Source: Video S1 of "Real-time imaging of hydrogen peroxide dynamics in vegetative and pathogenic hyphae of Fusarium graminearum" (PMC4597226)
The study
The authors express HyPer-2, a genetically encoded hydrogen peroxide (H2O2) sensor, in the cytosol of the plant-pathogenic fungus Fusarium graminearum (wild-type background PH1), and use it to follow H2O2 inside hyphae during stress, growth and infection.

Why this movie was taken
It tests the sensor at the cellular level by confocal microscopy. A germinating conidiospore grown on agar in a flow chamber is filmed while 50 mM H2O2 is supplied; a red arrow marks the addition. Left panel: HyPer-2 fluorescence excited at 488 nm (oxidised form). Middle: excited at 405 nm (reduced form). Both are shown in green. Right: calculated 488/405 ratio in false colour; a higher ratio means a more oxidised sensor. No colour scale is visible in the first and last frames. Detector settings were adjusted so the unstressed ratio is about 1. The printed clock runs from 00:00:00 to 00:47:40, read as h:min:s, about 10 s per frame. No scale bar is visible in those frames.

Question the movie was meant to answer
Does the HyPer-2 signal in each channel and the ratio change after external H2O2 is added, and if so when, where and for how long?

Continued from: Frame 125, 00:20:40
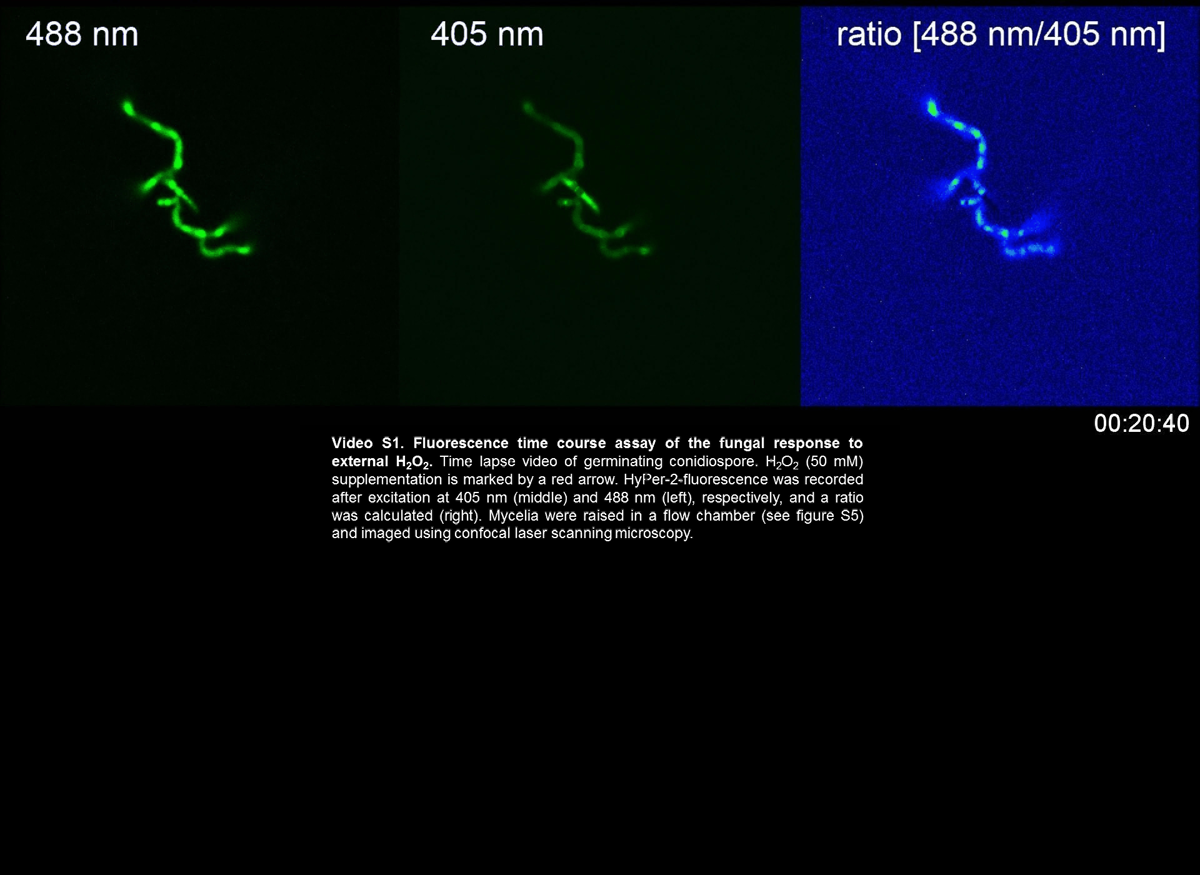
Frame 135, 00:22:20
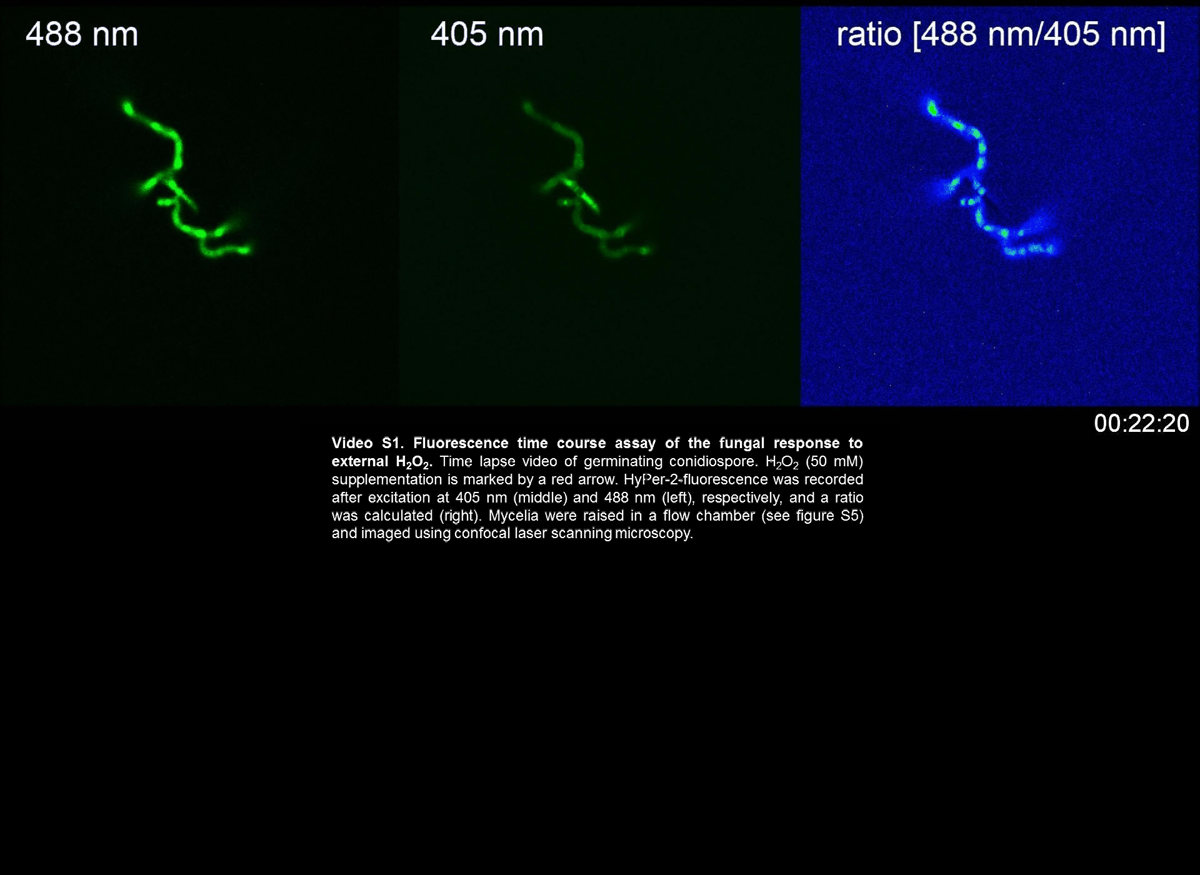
The hyphae have almost reached balance, with only a slight further rise nearly 19 minutes after the arrow. HyPer-2's ratio gains about 2% in 100 seconds, mostly in the lower tubes and the branches near the conidium, while the tip of the longest tube no longer rises. The 488 nm signal is levelling off at about 1.7 times its resting value and the 405 nm signal at about three quarters, so net sensor conversion is now very slow.

Such levelling while the oxidant presumably remains outside suggests that HyPer-2 oxidation is almost matched by thiol-based reduction, or that the sensor is approaching saturation. The lowest tube's patches still display lower values than those of the longest tube, but that tube also started lower, and its relative rise of about 2.4-fold is the same. Its lower reading is therefore no evidence for a less oxidised sensor. No branch shows a falling ratio, so any induced antioxidant defence is not yet restoring the resting state. The pointed conidial cell stays low, and no tip visibly advances.

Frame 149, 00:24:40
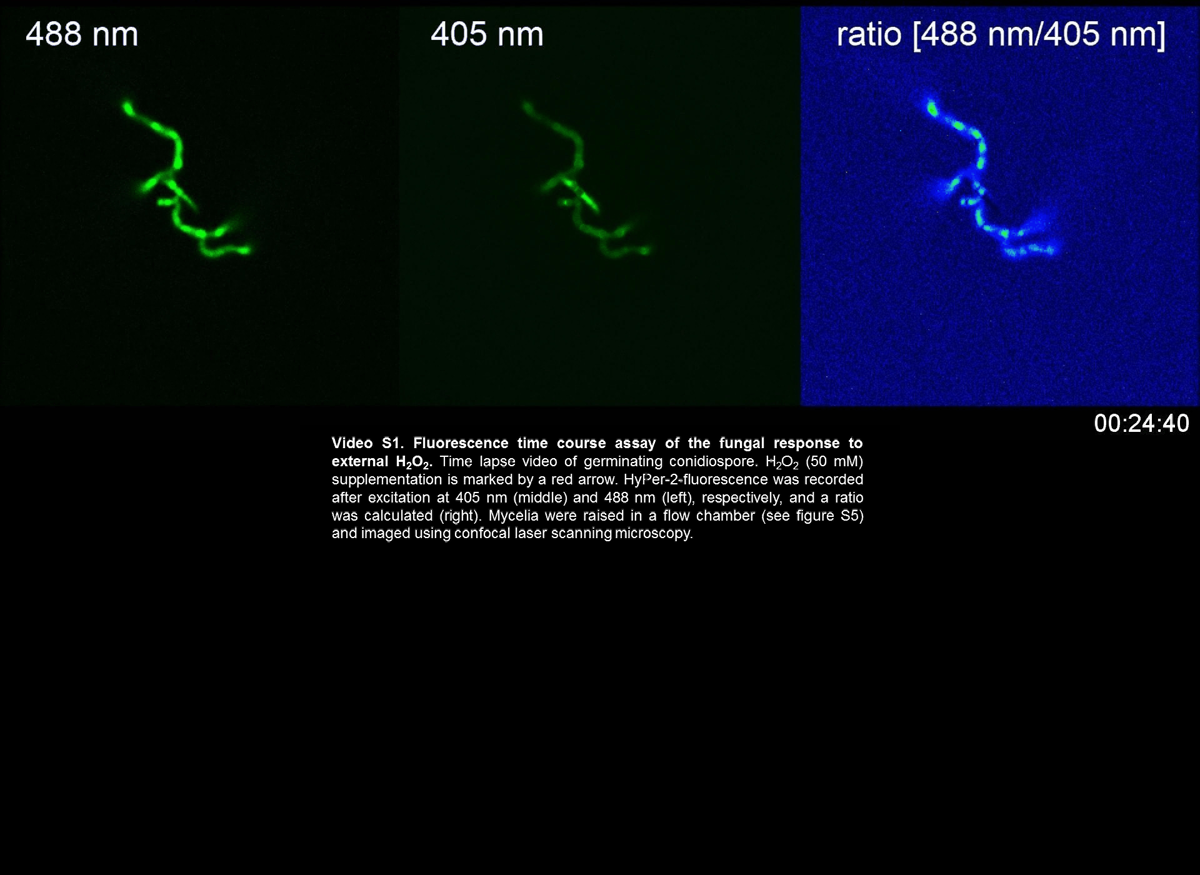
The hyphae reach the highest oxidation so far and then hold it, about 21 minutes after the arrow. HyPer-2's ratio gains a last 3% over these 140 seconds, to about 2.4 times its resting value, and is nearly level by the end. This gain no longer comes from new 488 nm signal, which has stopped rising and slips by about 1%; it comes from the 405 nm signal, which is still fading. The balance between oxidation and reduction, or the limit of the sensor, has therefore been met or nearly so.

The tubes keep their cytosolic HyPer-2, with no sudden loss of 488 nm signal, so their plasma membranes are probably still intact and the stress has not visibly lysed them. The patches stay where they were, suggesting that the vacuoles or other organelles shaping them are barely moving. That fits hyphae that are not extending, but the tips were already static before the arrow, so H2O2 cannot be blamed for this. The pointed conidial cell stays low in ratio.

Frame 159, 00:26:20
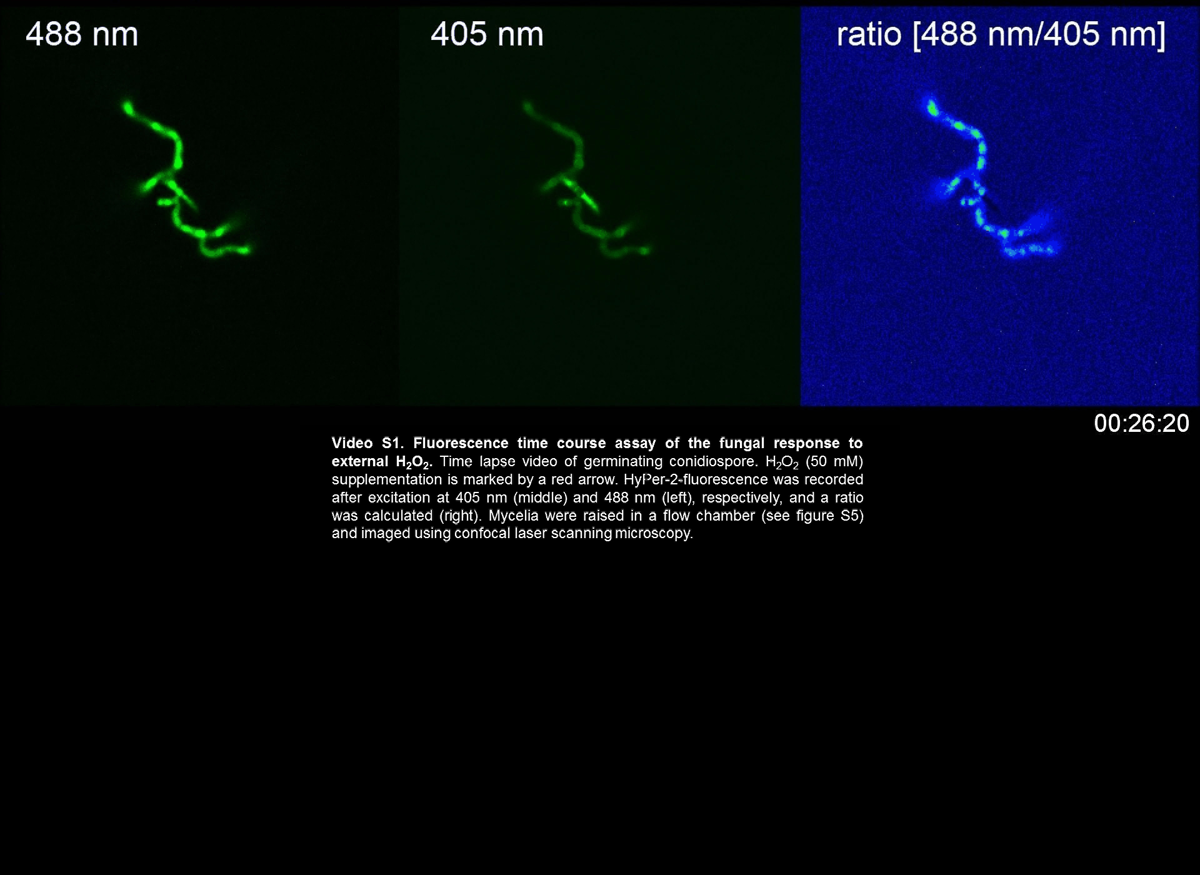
The hyphae are at the top of their response, and nearly 23 minutes after the arrow the first small sign of a turn appears. HyPer-2's 488 nm signal slips by about 1.5% over these 100 seconds while the 405 nm signal stays level, so the ratio edges down by about 1%. The change is small, but the same slip runs through nearly all the tubes, whereas the pointed conidial cell barely changes, so a drop in laser power or a focus shift is an unlikely cause.

In other cells, HyPer is re-reduced over minutes to tens of minutes once H2O2 is removed. The smallness of the slip therefore probably means that oxidant is still entering, though depleted thiol reductants or NADPH could also keep the sensor oxidised. A slight loss of fluorescence from the oxidised, 488 nm-excited form by bleaching would look similar. The patches stay in place and the tubes retain their cytosolic sensor, so there is still no visible sign of lysis or tip growth.

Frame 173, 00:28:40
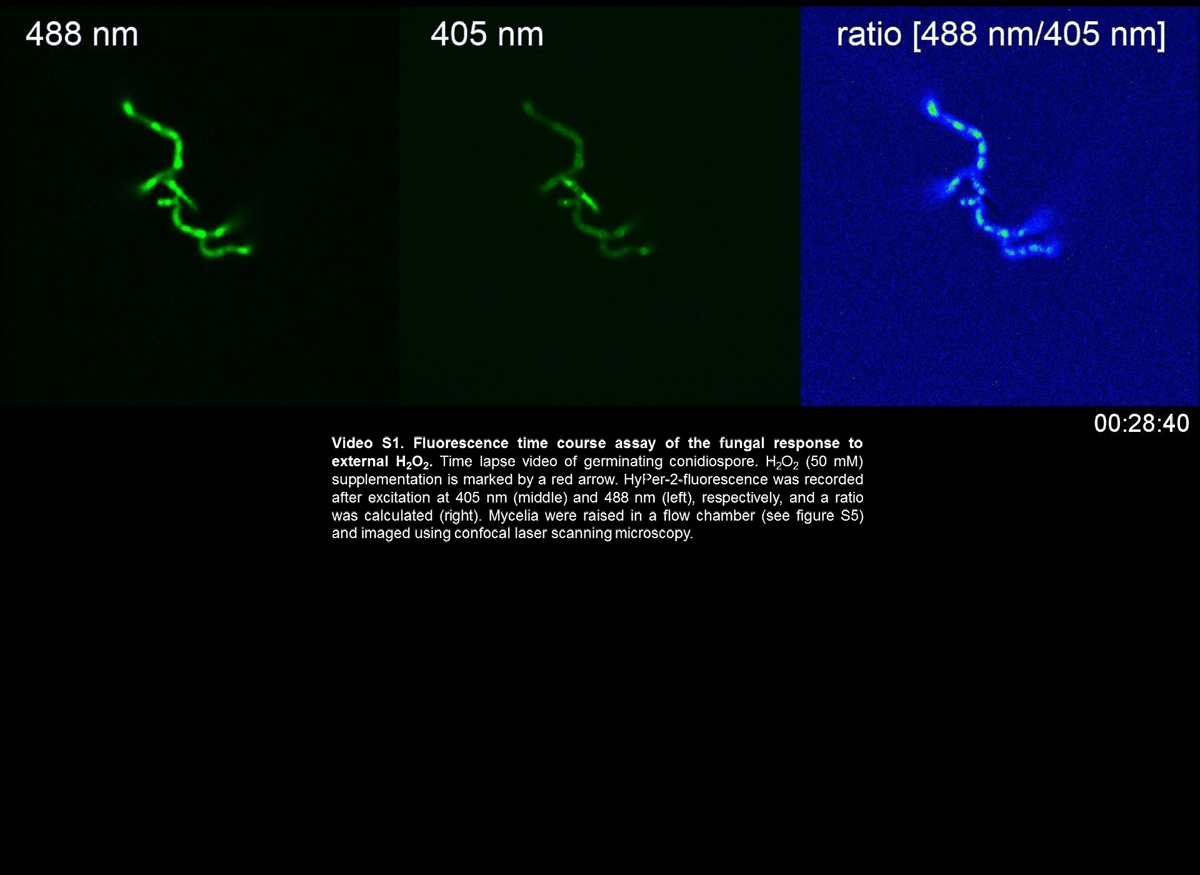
The hyphae remain strongly oxidised 25 minutes after the arrow, but HyPer-2's signal is now weakening in the tubes. The 488 nm signal falls by about 3% and the 405 nm signal by about 2%, so the ratio loses only some 1%. A fall in both channels together points mainly to lost sensor fluorescence, probably by bleaching or sensor breakdown, with little change in the redox balance itself. The 488 nm signal of the pointed conidial cell hardly falls, so the loss belongs to the tubes rather than to the illumination.

The ranking among tubes, with the longest displayed above the lowest, was already present at rest, and both have risen about 2.3- to 2.4-fold. It therefore says little about unequal oxidation, and blur and background in the lowest tube explain much of it. The conidium is different: its pointed cell has hardly changed although it lies directly against oxidised tubes, while the cell at its other end has risen to about 1.6 times its resting ratio. A less permeable or better defended spore cell, or autofluorescence, is more likely than lack of exposure. No tip visibly advances, and the tubes retain most of their sensor.

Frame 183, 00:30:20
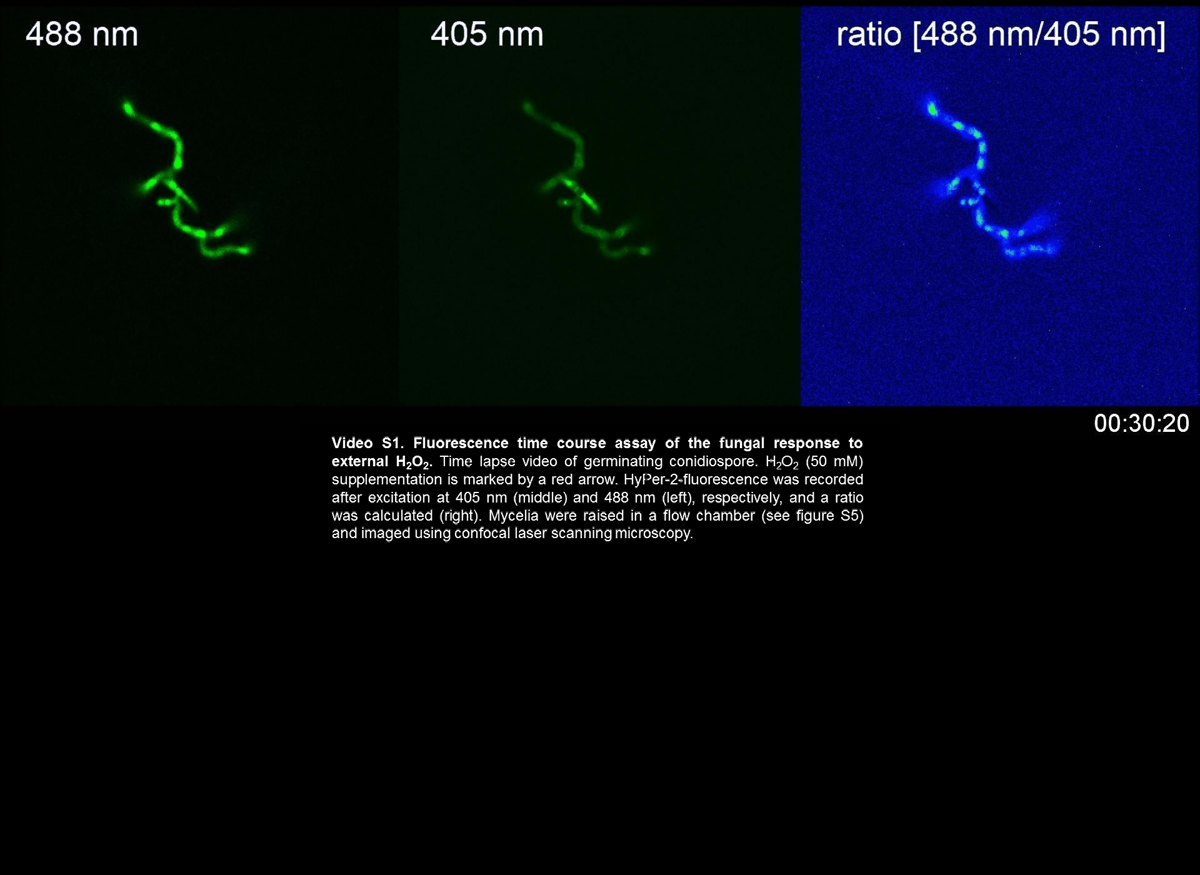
The hyphae have begun to come down from their peak: almost 27 minutes after the arrow, HyPer-2's ratio falls by about 3% over these 100 seconds, to roughly 2.26 times its resting value. The fall is shared by the longest tube, the side branches and the lowest tube, so it is not a focus shift in one of them. It comes from the 488 nm signal, which loses about 3%, while the 405 nm signal is level and the pointed conidial cell does not dim.

A shared decline without washout could mean that scavenging and thiol-based reduction are starting to win, that less H2O2 now arrives, or that the cytosol is acidifying. The 405 nm signal should then return, and it does not. Since it had been fading throughout, a small return could be cancelling that fade. Preferential bleaching of the oxidised form under 488 nm light would also fit. No tip visibly advances.

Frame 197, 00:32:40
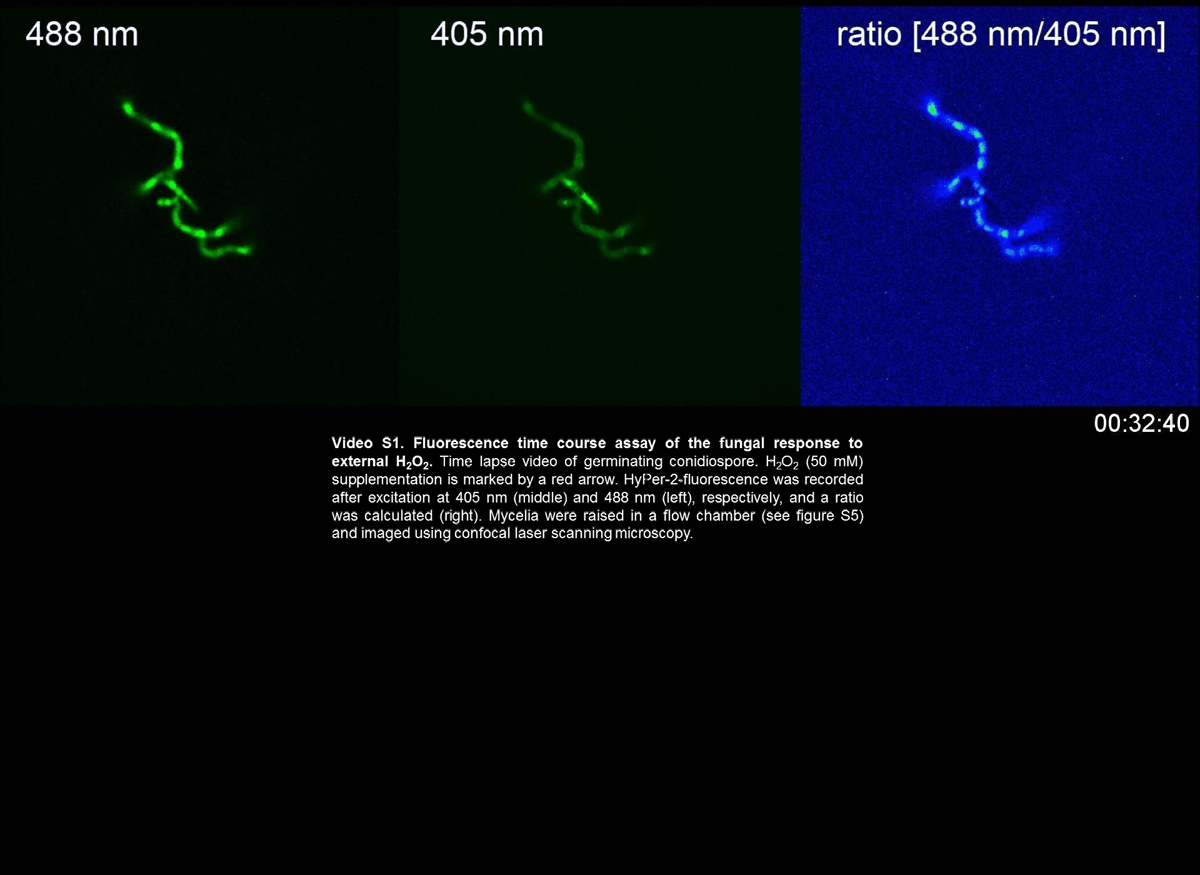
The hyphae continue their slow decline while staying well above rest 29 minutes after the arrow. HyPer-2's 488 nm signal drops by about 4% over these 140 seconds and the 405 nm signal by about 2%, so the ratio falls by another 2%, to about 2.2 times its resting value. The longest tube, the lower branch point and the lowest tube decline together, and blurred and sharp tubes behave alike, which argues against focus drift.

Two processes probably overlap. Loss of fluorescence, by bleaching or sensor breakdown, lowers both channels. The extra loss at 488 nm would then be partial return of the sensor to its reduced form, through better scavenging, stronger thiol reduction or falling supply, or else faster bleaching of the oxidised form. The pointed conidial cell keeps nearly constant signals in both channels, so a general drop in illumination is excluded. No tip visibly advances, and the tubes keep most of their sensor.

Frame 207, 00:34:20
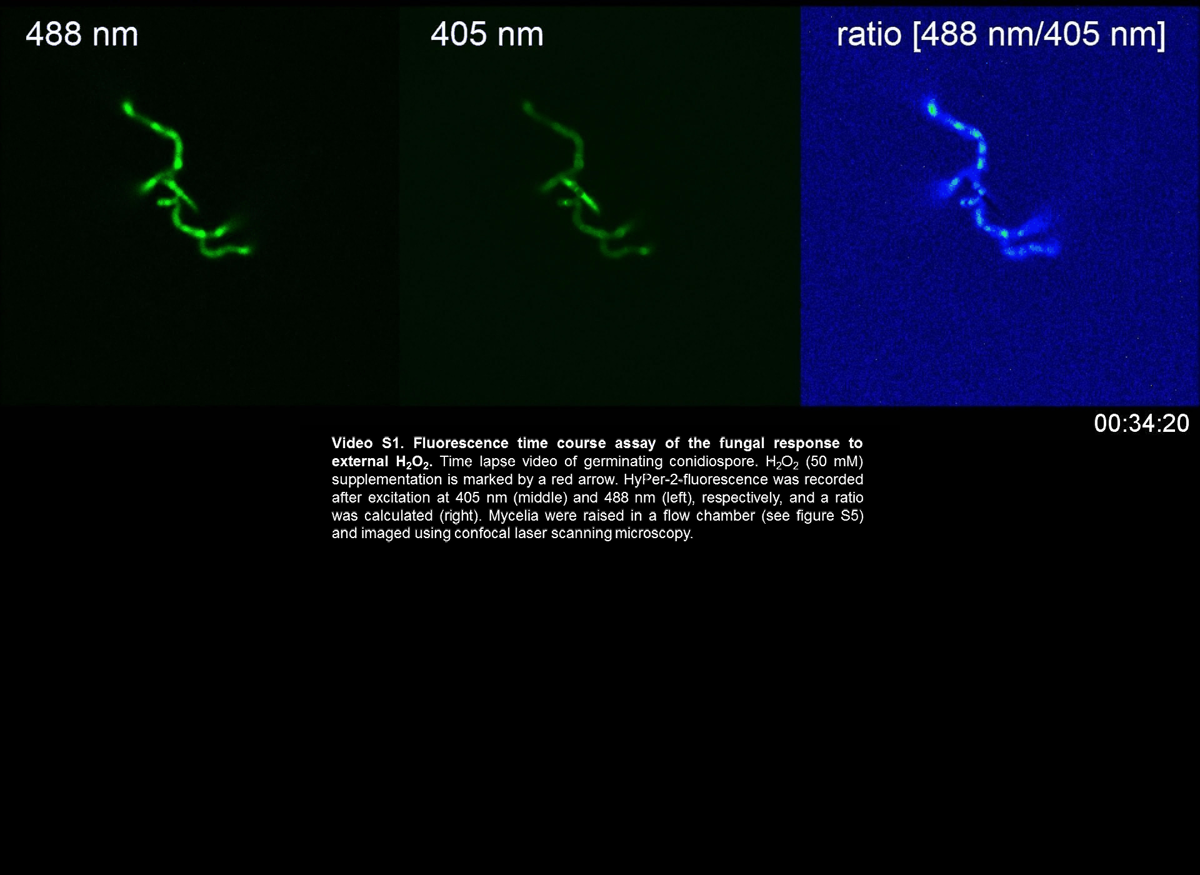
The hyphae keep drifting back from their oxidised peak, almost 31 minutes after the arrow. HyPer-2's ratio falls by about 2% in these 100 seconds, to 2.17 times its resting value, because the 488 nm signal drops by some 3% while the 405 nm signal slips by about 1%. The fall is again shared by the tubes rather than confined to the lower branch point or the lowest tube.

In *F. graminearum*, H2O2 stress raises transcripts of two catalases and a superoxide dismutase, and activation of these stress genes needs Fgap1 (PMC3861502); those measurements come from older mycelium at a far lower dose. In yeasts, half an hour is usually enough to induce antioxidant genes, so adaptation could be contributing here, though nothing in the movie reports gene expression or enzyme activity. At 50 mM, the stress may equally have impaired protein synthesis or NADPH supply. The 405 nm signal does not return as re-reduction alone would require, so bleaching or sensor loss must be part of the change. The pointed conidial cell stays low in ratio, and no tip visibly advances.

